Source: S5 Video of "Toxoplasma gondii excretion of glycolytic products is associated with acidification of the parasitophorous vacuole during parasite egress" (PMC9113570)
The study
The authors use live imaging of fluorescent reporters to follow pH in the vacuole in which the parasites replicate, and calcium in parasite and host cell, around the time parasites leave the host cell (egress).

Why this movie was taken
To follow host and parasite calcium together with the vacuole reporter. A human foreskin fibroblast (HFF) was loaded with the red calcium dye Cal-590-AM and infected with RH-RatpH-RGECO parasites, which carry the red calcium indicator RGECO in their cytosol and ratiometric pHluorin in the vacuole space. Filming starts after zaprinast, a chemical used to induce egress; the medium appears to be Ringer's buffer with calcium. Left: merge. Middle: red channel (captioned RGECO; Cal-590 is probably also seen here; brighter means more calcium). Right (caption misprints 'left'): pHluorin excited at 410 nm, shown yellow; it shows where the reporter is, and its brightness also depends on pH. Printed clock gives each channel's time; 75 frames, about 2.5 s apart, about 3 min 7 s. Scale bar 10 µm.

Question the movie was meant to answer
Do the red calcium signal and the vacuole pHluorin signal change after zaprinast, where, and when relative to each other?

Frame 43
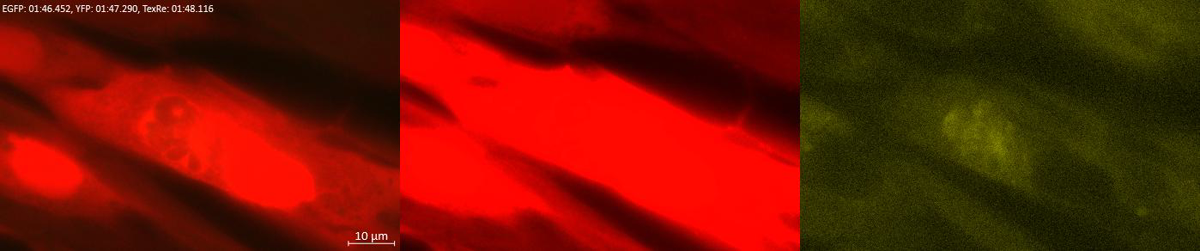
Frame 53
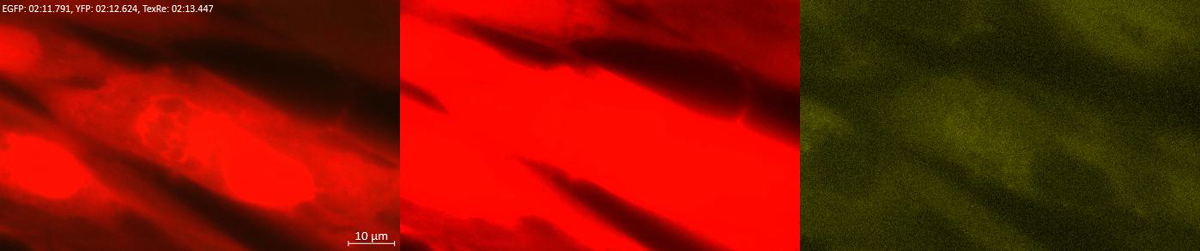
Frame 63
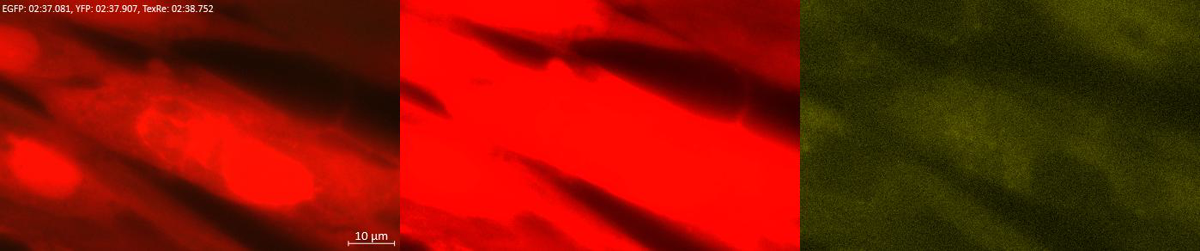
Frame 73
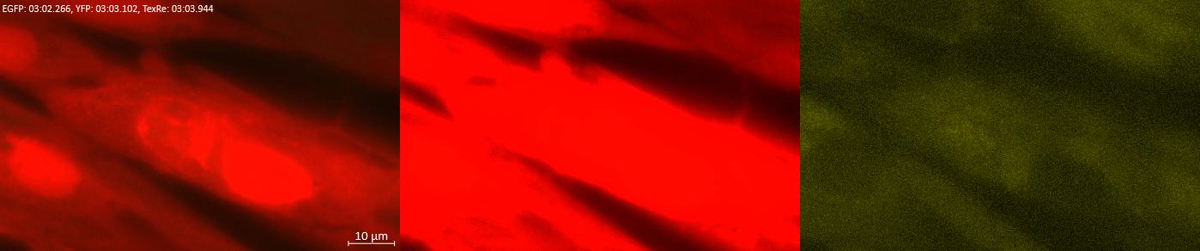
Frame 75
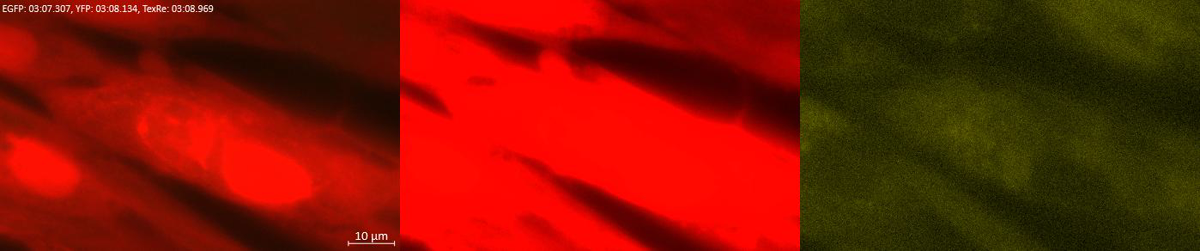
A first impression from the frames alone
Calcium responses appear in neighbouring fibroblasts in sequence after the host surge. The cell below and the one beyond the host's upper end brighten at 1:43–1:48, and a cell across the gap brightens at about 2:00–2:20. The order fits a relayed signal such as released ATP or gap-junction messengers, which are known in fibroblasts. If true, vacuole opening would alert the surrounding tissue before any parasite leaves. The sequence is seen; the relay is inferred.

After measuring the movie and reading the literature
Neighbouring cells' calcium rises after infected cell's surge
In one film of a Toxoplasma-infected skin cell given an egress drug, three of three scorable neighbouring cells show a calcium jump after the infected cell's own surge (two within about 13 seconds, one about 40 seconds later), but the delays do not follow distance and no control shows that a signal passed between them.

The deciding tests of a relay are missing, and the one this film allows came out against its simple form. There is no zaprinast control on uninfected dye-loaded cells, no wide field and no blocker. The lower-left and top neighbours sit across equally wide gaps (8.0–9.6 and 7.6–10.4 µm), yet the top cell responds about 30 s later. The first reader named failure to scale with distance as a refutation; with three cells it weakens the relay without excluding it.

The observation itself holds. The host surge appears at frames 37–38, half-rise about 94 s at its nucleus, reaching its upper-left tip by 100 s. Three of three scorable neighbours surge afterwards. The lower-left cell makes its largest step at 105 s and the upper-left cell at 108 s; the cell across the gap does so at 136–138 s. Before the host surge their largest single-frame steps were 4–6% of baseline, against 18–86% after. The red panel saturates, but the linear merge panel shows the same. Host light reaching a cell-free gap is about a tenth of the rise in the two nearest nuclei, and the top cell brightens while the host dims. Only the right part of the top strip is mostly scatter.

Other measurements also speak against a signal from the host. All three neighbours were already climbing 1.5- to 2-fold before its surge, so drug, handling or light acts on them directly. Zaprinast egress averages about 130 s in this strain, so a neighbour with its own vacuole outside the frame would surge in this window. Spread within neighbours is not resolved. In favour, two of three surge within 13 s of the host; independent timing would give that in 1.4–10% of simulations, depending on my assumed distributions, with a window chosen afterwards.

"Vacuole opening alerts the tissue" is too wide. The two near cells start when vacuole 410 nm texture has fallen about a fifth to a quarter, a fall that mixes acidification with leakage.

The paper reports only the infected cell: Fig 4, S2, S3 and the Fig 8 model contain no neighbour calcium. No other movie opened carries host dye. The nearest known result is rotavirus ADP waves into uninfected neighbours, with Shigella as a second case. What is left as new is the Toxoplasma setting, not a mechanism. I hold coupling to the host and independent zaprinast-timed responses about equally likely, near 45% each.

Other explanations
1. Independent responses timed by zaprinast, about 45%. Includes neighbours with a vacuole outside this 87 x 55 µm field, and direct drug, handling or light effects on uninfected cells. For: RH-RatpH egress after zaprinast averages about 130 s (S1B Fig), the same window; 3 of 3 neighbours ramp before the host surge; delay does not follow distance. Against: two cells within 13 s of the host is tight unless timing is narrow (1.4–10%); no vacuole is visible in the imaged parts of the neighbours (410 nm image), though they are cut off by the frame. S3 Fig uninfected controls measure pH, not calcium.
2. Scattered host light: under 5% for the three scored cells (size and timing do not fit); likely for the right part of the top strip.
3. The upper-left region belongs to the host (second nucleus or overlap): about 10%, which would leave 1 of 2 neighbours within 13 s. Against: sharp border and separate nucleus.

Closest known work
Nearest opened: PMC10790754 (passages read). Rotavirus-infected cells release ADP, which drives P2Y1/IP3R calcium waves in uninfected neighbours. Same: calcium rises in cells around an infected one. Differs: virus, repeated waves, mechanism tested by knockouts. What would be left as new is only the setting, Toxoplasma drug-induced egress in fibroblasts, with causation untested here.
PMC4748038 (passages read): Shigella review; hemichannel ATP and gap junctions carry calcium responses to bystander cells, at invasion.
PMC5640625 (passages read): astrocyte waves, gap junction near and ATP far, 9–23 µm/s; no infection.
PMC7763550 (passages read): host G-protein signalling aids Toxoplasma egress; infected cell only.
PMC4850295 (passages read): zaprinast raises parasite calcium through PKG; no fibroblast calcium control in the passages read.
PMC8216714: search listing only, not opened.
Searches 10, 11, 23 and 25 listed no report on neighbours' calcium during Toxoplasma egress; they match titles and abstracts only.

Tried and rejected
Red panel: saturated, replaced by merge. Spill-over: subtracted at 1x and 2x; the three scored cells survive, the top-right strip does not. Delay against distance: gaps equal (8.0–9.6 and 7.6–10.4 µm), delays about 30 s apart, so against a simple relay. Direction within cells: not resolved at 2.5 s. Pre-surge jumps in neighbours: none. Chance coincidence: 1.4–10% under assumed timing, window post hoc. Vacuole in neighbours: none visible, cells cropped. Repeats: no host dye.

